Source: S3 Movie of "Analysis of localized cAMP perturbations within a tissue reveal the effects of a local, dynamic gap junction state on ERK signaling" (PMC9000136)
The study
The authors grow MDCK (dog kidney) epithelial monolayers in which some or all cells carry bPAC, an enzyme that makes cAMP under blue light. They follow ERK activity in single cells to separate regulation inside a cell from effects of cell-cell coupling.

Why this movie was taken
It is a mixed monolayer with a small cluster of 'emitters' (bPAC plus reporter) among 'receivers' (reporter only). The grey image is widefield fluorescence of ERK-KTR-YFP, a reporter in both cell types: it leaves the nucleus when ERK is active and accumulates there when ERK activity is low. Numbers label tracked nuclei, white for emitters and yellow for receivers. The plot below shows the blue light input in minutes: off 0-40, on 40-80, off 80-120, on from 120 to the end near 160, both pulses at the same amplitude (Fmax). 160 frames; no scale bar. No drug is mentioned.

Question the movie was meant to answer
How does the reporter's distribution between nucleus and cytoplasm behave over time in emitters and surrounding receivers during and between light pulses, and do the cells change position?

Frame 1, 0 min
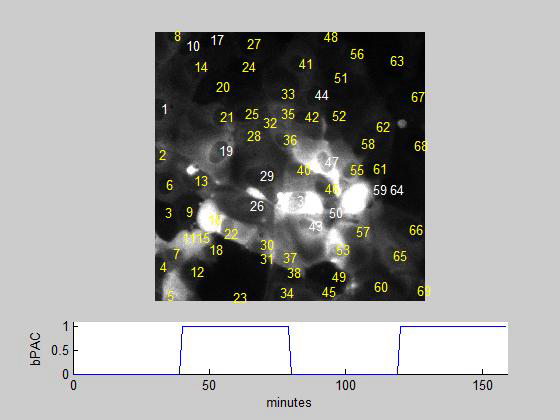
This epithelial monolayer mixes two kinds of MDCK cell. Emitters carry bPAC, which makes cAMP in blue light; receivers carry only the reporter, so light should not raise their cAMP directly. In other cells, cAMP acts through PKA and Epac, and can damp ERK (by inhibiting Raf-1) or raise it (through Rap1 and B-Raf), depending on the cell type. Epithelial neighbours can also share signals: cAMP can pass through gap junctions, and ERK activity can spread through shed EGFR ligands or through mechanical pulling. The two light pulses therefore ask whether emitters change their own ERK activity, and whether receivers touching them follow.

The light is still off, so this is the resting state. Emitters 19 and 47 hold ERK-KTR in the cytoplasm around a dimmer nucleus, which indicates basal ERK activity, probably sustained by growth factors or autocrine EGFR signalling. Emitters concentrate around the centre, with a few scattered farther out, and receivers surround them. Reporter expression varies greatly: a few cells are saturated and many receivers barely rise above background, so ERK state should be read from each cell's nucleus-to-cytoplasm contrast rather than its brightness. One frame cannot show whether the baseline is steady or whether cells are moving.

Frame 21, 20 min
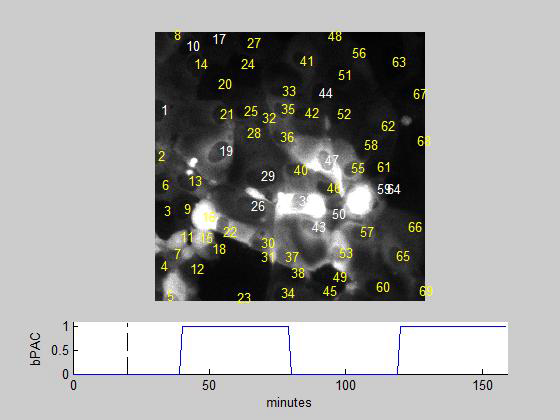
The monolayer settles into a resting state with basal ERK activity while the light is off. Over the first 10-12 min emitter 19 and receivers 55 and 37 export more ERK-KTR: their nuclei dim by about 20-25% while their cytoplasm hardly changes, so this is transport rather than bleaching. After that the contrast changes little, and emitters 19 and 47 keep nuclei dimmer than their cytoplasm. ERK activity therefore probably rises slightly at first, perhaps as cells recover from handling or from light before recording, so the later minutes give the fairer reference for the first pulse. Saturated cells and the faintest receivers cannot be judged. The dark oval beside emitter 43 stands out more clearly now, but a slight focus change or cell reshaping could explain that, so it is not good evidence of an ERK change.

The cells are already moving slowly. Receivers 33, 35, 58 and 62 have shifted outward by a fraction of a nuclear width, while emitters 19, 26, 29 and 47 have barely moved. That difference argues against simple stage drift. The sheet is probably rearranging through ordinary actomyosin-driven crawling and pulling at junctions. Because this precedes illumination, later movement cannot automatically be credited to cAMP.

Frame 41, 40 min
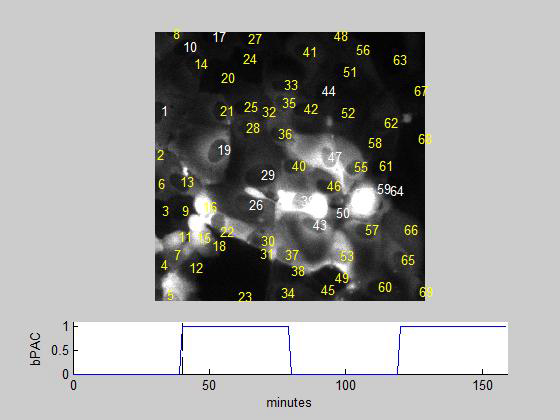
The readable emitters reach the first light pulse with basal ERK activity intact. Nuclei 19 and 47 are still dimmer than their cytoplasm, with 19's contrast at least as clear as before, so ERK-KTR is still being exported. The light has only just come on. bPAC can begin making cAMP almost at once, but any effect on ERK and then on reporter transport should take minutes, so this frame serves as the end of the baseline rather than a response.

Beside label 16, one rounded, saturated body elongates at about 30 min, pinches by 33 and is two similar lobes by 40. This is probably cytokinesis of a mitotic cell, although saturation hides the chromosomes, and fragmentation of a dying cell or two overlapping cells parting remain possible. It began in the dark, so bPAC did not cause it.

Slow rearrangement also continues: receivers 33, 35 and 41 move farther from the emitter cluster, while emitter 29 stays nearly still.

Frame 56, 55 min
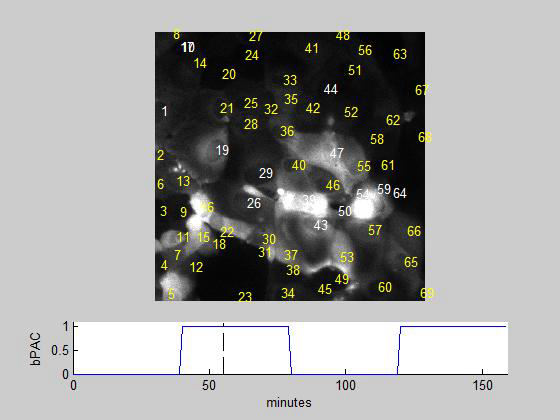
Emitters lose ERK activity soon after bPAC is switched on. In 19 and 47 the nuclei are still dark at 42 min, begin filling with ERK-KTR by 45, and by 48 to 55 match or exceed cytoplasmic brightness; 26 and 43 fill at the same time, and saturated 39 fills too. Emitter 29 is the exception, lightening only briefly. The few-minute delay suits cAMP build-up, a fall in ERK and reporter re-import. Forskolin, which also raises cAMP, has likewise been linked to an early fall in ERK in MDCK cells through PKA and Src [PMC10772552]; the movie does not show the route.

Receivers clearly follow. The dark nuclei of 46 and 55, which touch bright emitters, fade within the same minutes, half-way by about 43-45 min against 43-45 in the emitters. Nucleus 55 brightens as its cytoplasm dims, so reporter has moved and defocus is not the cause. Nuclei 30 and 37 and the bright cell by labels 16 and 22 also fill, whereas 40 stays dim with at most a slight change. Small molecules such as cAMP crossing gap junctions could act this fast: cAMP crosses Cx43 channels in HeLa cells [PMC7866863]. A direct light effect is not excluded.

Receivers 33, 35 and 28 keep edging outward, much as before the pulse. Label 17 jumps onto 10 between 52 and 55 min, which is a tracking error rather than migration.

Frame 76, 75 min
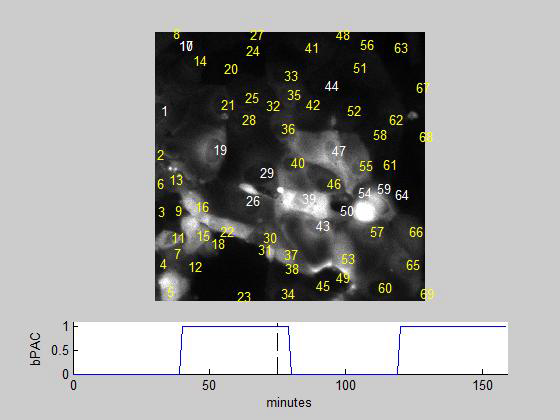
Emitter ERK activity recovers partly in some cells while the light stays on, so the drop after switch-on is partly transient. Nuclear ERK-KTR in 47 and 43 peaks within about 10 min of light-on and has fallen back part of the way by about 60 min, then stays level. A paler disc reappears in 19 from about 62-65 min, but its nucleus gains little export overall, and 26 shows no recovery. Possible causes are phosphodiesterase feedback lowering cAMP, desensitisation downstream of it, or a slower Rap1/B-Raf route.

Receivers vary in the same way. Nucleus 55 dims a little from its peak, 46 stays on a plateau, and 37 keeps filling through the pulse. The cell by 22 stays nearly uniform and 40 remains dim. Neighbours thus hold their ERK low for as long as the emitters are driven, with different time courses.

A small dark area beside emitter 50, between 39 and the saturated round cell, deepens and widens from about 55 min. It could be a fluid-filled space, a gap or a vacuole. The two lobes near 16 lose their saturation and flatten against their neighbours, as daughters respreading after division would, which makes cell death less likely.

Receivers 20, 33, 35 and 58 keep drifting outward and emitter 44 moves the same way, while 29 barely moves, so the slow rearrangement continues.

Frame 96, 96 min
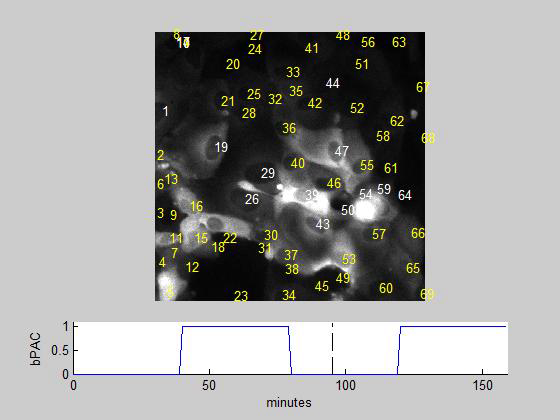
Emitters regain ERK activity more fully once bPAC is switched off. Nucleus 47 is darkening by 83 min, three minutes after light-off. By 86 nuclei 19, 26 and 47 are all clear dark ovals and stay so to 96, showing renewed export of ERK-KTR. Probably phosphodiesterases clear the remaining cAMP once synthesis stops, the brake on the ERK pathway eases and ERK rises. The weaker recovery during the pulse was therefore partial, with light still holding ERK down.

Receivers recover almost in step. Nuclei 46 and 55 are half-way back by about 84 min and 30 and 37 by about 85, against 82-83 in 19, 26 and 47, while the cytoplasm of 46 and 55 brightens as the nuclei dim. The bright cell by labels 16 and 22 is slowest: a dim nucleus emerges at about 86-89 min and is distinct by 93. A receiver that loses its signal when the emitters do fits shared cAMP or another fast relay. The identity of the cell by 22 is uncertain because its labels sit off the nucleus, but 46 and 55 are clearly labelled receivers.

The dark space beside emitter 50 is larger and sharply edged. Receivers 20, 28, 33 and 35 keep drifting outward in the dark, so this movement does not need ongoing bPAC activity. Label 14's jump onto 10 and 17 is a tracking error.

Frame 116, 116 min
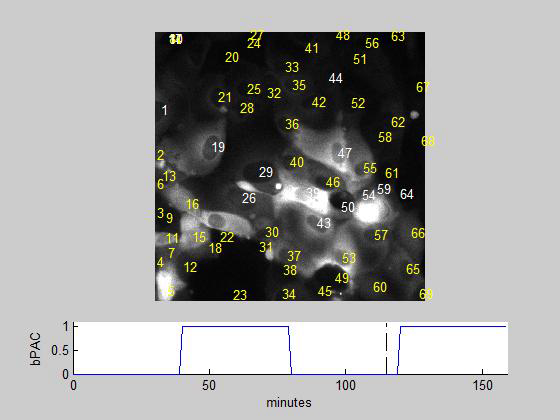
The monolayer reaches the second pulse with basal ERK activity restored. Emitter nuclei 19, 43 and 47 stay dimmer than their surroundings, though the contrast of 19 and 47 eases a little, so ERK-KTR export continues, perhaps slightly weaker than just after light-off. Residual cAMP evidently no longer restrains ERK much, and the first pulse did not leave these cells unresponsive in any lasting way.

Receivers hold too: nuclei 46 and 55 remain clearly dim, 37 becomes a distinct dark oval, and the bright cell by label 22 keeps a sharply dim nucleus, so its recovery was not a brief focus effect. Whether cAMP, another shared signal or light itself caused the receivers' earlier dip remains open; the second pulse can test whether it repeats.

Meanwhile cells reshape. The dark space beside emitter 50 keeps enlarging after the light is off. The dark area beside 49, present from the start, becomes rounder and more sharply bounded from about 106 min without clearly growing; it could be a gap, a fluid-filled dome or an unlabelled cell. Receivers 20, 25, 28, 33 and 35 and emitter 44 keep drifting outward at roughly one nuclear width per hour, while 29 hardly moves, consistent with ongoing light-independent rearrangement.

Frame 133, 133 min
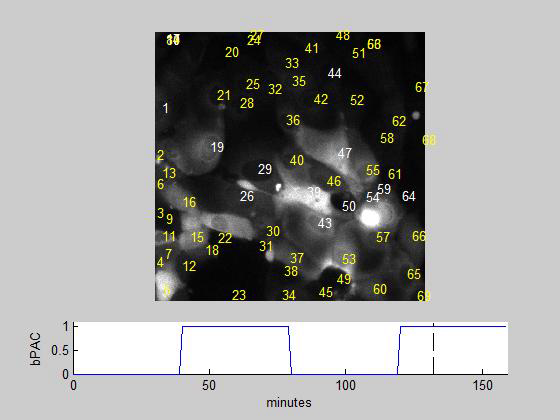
The emitters repeat the loss of ERK activity under the second light pulse, so the first response was not a one-off and the pathway had reset in the dark. Nuclei 19 and 47 are still dim at 122 min, begin filling with ERK-KTR by 125 and match or exceed their cytoplasm by 127-133. Emitters 26, 39 and 43 fill as well. The delay of a few minutes resembles the first pulse, again fitting cAMP build-up, a restraint on the ERK pathway, then reporter re-import. Emitter 29 again lightens only briefly. No clear partial rebound is visible yet.

Receivers repeat their response too, with no obvious lag. Nuclei 46 and 55 are half-way by about 124-125 min, as in the emitters, and nucleus 46 almost disappears into its cytoplasm; 37 fills as well. The cell by 22 responds less completely: its nucleus is distinct at 125 min and faint but visible at 133. Nucleus 40 stays dim with only a small step. Repetition in several labelled receivers ties the dip to the pulses and suits a fast relay from emitters such as cAMP through gap junctions, although a direct light effect is not excluded.

Receivers 20, 25, 33 and 35 and emitter 44 keep drifting outward without obvious acceleration. Label 63's jump onto 56 is a tracking error.

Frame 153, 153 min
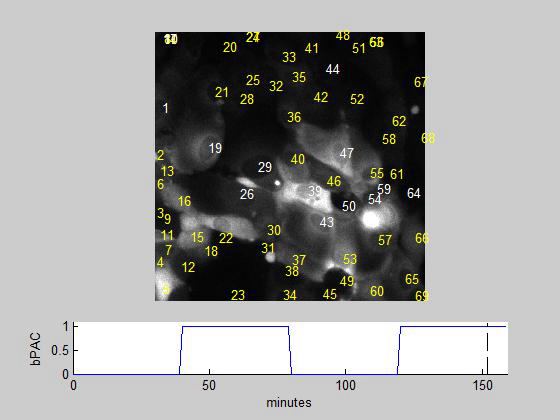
The emitters again regain some ERK activity while the light stays on, repeating the partial adaptation. Emitter 39's nucleus separates from its cytoplasm from about 140 min, and dim discs reappear at 43 and 19 by about 143-146, persisting to 153. Emitter 47 shows no sharp disc, but its nucleus also gives back about half of its gain. Much of this return has happened by 136-141 min, about 16-21 min after switch-on, much as in the first pulse for 43 and 47. Recurrence at a similar delay makes focus drift a weaker explanation and favours built-in feedback, such as PKA-stimulated phosphodiesterase or desensitisation downstream of cAMP, though this reporter cannot distinguish them.

Receivers differ from one another. Nucleus 55 rebounds strongly and is a dim oval again by about 150 min, while 46 stays as bright as its cytoplasm with no rebound. The bright cell by 22 keeps only a faintly dim nucleus, and 40 stays dim. Receivers next to the same emitters can therefore adapt or stay suppressed, perhaps because coupling or phosphodiesterase activity varies between cells.

Receivers 20, 28, 33 and 35 and emitter 44 continue outward at a similar slow pace, whereas 29 hardly moves. Cell positions do change, but light pulses do not obviously drive it.

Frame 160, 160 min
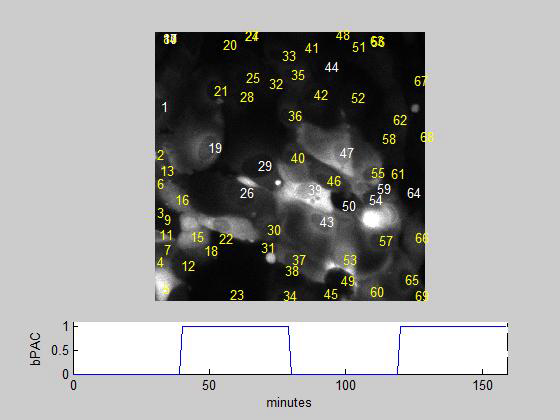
The emitters end the movie in the partly adapted state, with little further change over these seven minutes. Nuclei 19 and 43 keep dim discs and 39 keeps a paler oval beside small dark spots, possibly vacuoles, so some ERK-KTR export continues although light is still driving bPAC. Emitter 47 remains nearly uniform. A plateau like this would fit cAMP synthesis being balanced by phosphodiesterase breakdown, or damped signalling downstream. Because recording stops with the light on, a second recovery after switch-off is untested.

Receiver 55 holds its rebound with a dim nucleus, whereas 46 is still suppressed, its nucleus as bright as its cytoplasm. The bright cell by 22 shows no clear rebound and 40 stays dim. Across both pulses, readable receivers next to the emitters therefore lose ERK activity nearly in step with them, but the strength and recovery differ from cell to cell.

Receivers 20, 25, 28, 33 and 35 and emitter 44 drift slightly farther outward, while 29 barely moves. Cells do change position, but slowly and in light and dark alike, suggesting ordinary monolayer rearrangement rather than a cAMP-driven response.

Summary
Emitters use bPAC to make cAMP in blue light, and ERK-KTR shows how ERK activity responds in them and their neighbours. In the dark (0-40 min), emitters 19 and 47 exported the reporter from their nuclei, showing basal ERK activity, after a small rise in export over the first 10-12 min. Within about 5-10 min of light-on, the reporter filled the nuclei of 19, 26, 43 and 47, so ERK activity fell; in MDCK cells forskolin-raised cAMP has been linked to an early fall in ERK through PKA and Src [PMC10772552]. Labelled receivers 46, 55, 37 and 30 followed within a minute or two. Emitters 43 and 47 regained some export by about 60 min despite continued light, suggesting negative feedback. After light-off at 80 min, most emitters were half-way back by 82-83 min and receivers by 84-87, as expected once phosphodiesterases clear cAMP. The second pulse repeated the fall by 125-133 min and the partial return from about 136-141 min in emitters 19, 43 and 47. Meanwhile the monolayer slowly rearranged in light and dark, and one cell near 16 probably divided.

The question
ERK-KTR moves into nuclei during light and out again in the dark, in readable emitters and in several adjacent receivers. Emitters 19 and 47 and receivers 46 and 55 show this: dim nuclei at 40 and 96 min, much weaker or lost contrast at 55 and 133 min. Nuclear and cytoplasmic signal change in opposite directions, so focus or bleaching is not the cause. The receiver response is not universal: the cell by 22 dips less in the second pulse, 40 stays dim, and many distant receivers are too faint to judge. Shared cAMP is likely but not shown, and a direct light effect is not excluded here. In the paper's single-emitter movie, however, receivers 10 and 15 respond to the first pulse but not to the equal second one, which a simple light effect would not predict. Cells do change position: comparing 0, 40, 96 and 160 min, receivers 20, 33 and 35 and emitter 44 drift outward at about one nuclear width per hour or slightly less, while 29 moves far less, and receivers on other sides of the cluster also move away from it. Drift begins before light and does not follow the pulses, so bPAC need not drive it. Label jumps near 10 and 56 are tracking errors.

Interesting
1. Emitter ERK activity partly returns about 16-21 min into each pulse, in 43 and 47 both times and in 19 clearly only in the second. Phosphodiesterase feedback or desensitisation downstream could cause this. Confidence is moderate, because cells differ: 26 barely adapts, and 29 shows only a brief response. A cAMP sensor alongside ERK-KTR, with and without phosphodiesterase inhibition, would separate the two.

2. Receivers respond almost as fast as emitters but recover differently: 55 rebounds strongly in the second pulse while 46, beside emitters 39 and 47, stays suppressed. Gap junctions can pass cAMP (shown for Cx43 in HeLa cells [PMC7866863]), so uneven coupling or uneven cAMP breakdown could explain this. Confidence is good that receivers respond, low on the route. Gap-junction block, dye transfer and a receiver-only monolayer under the same light would test it.

3. A small dark area beside emitter 50 darkens and widens from about 55 min and keeps enlarging to about 140, in light and dark. It could be a gap, a vacuole or a pocket of fluid. In MDCK cysts cAMP drives fluid secretion [PMC3594167], but a link here is a guess with low confidence. The dark area beside 49 was present from the start and only changed shape. Confocal sections with a membrane dye, with and without light, would identify both.

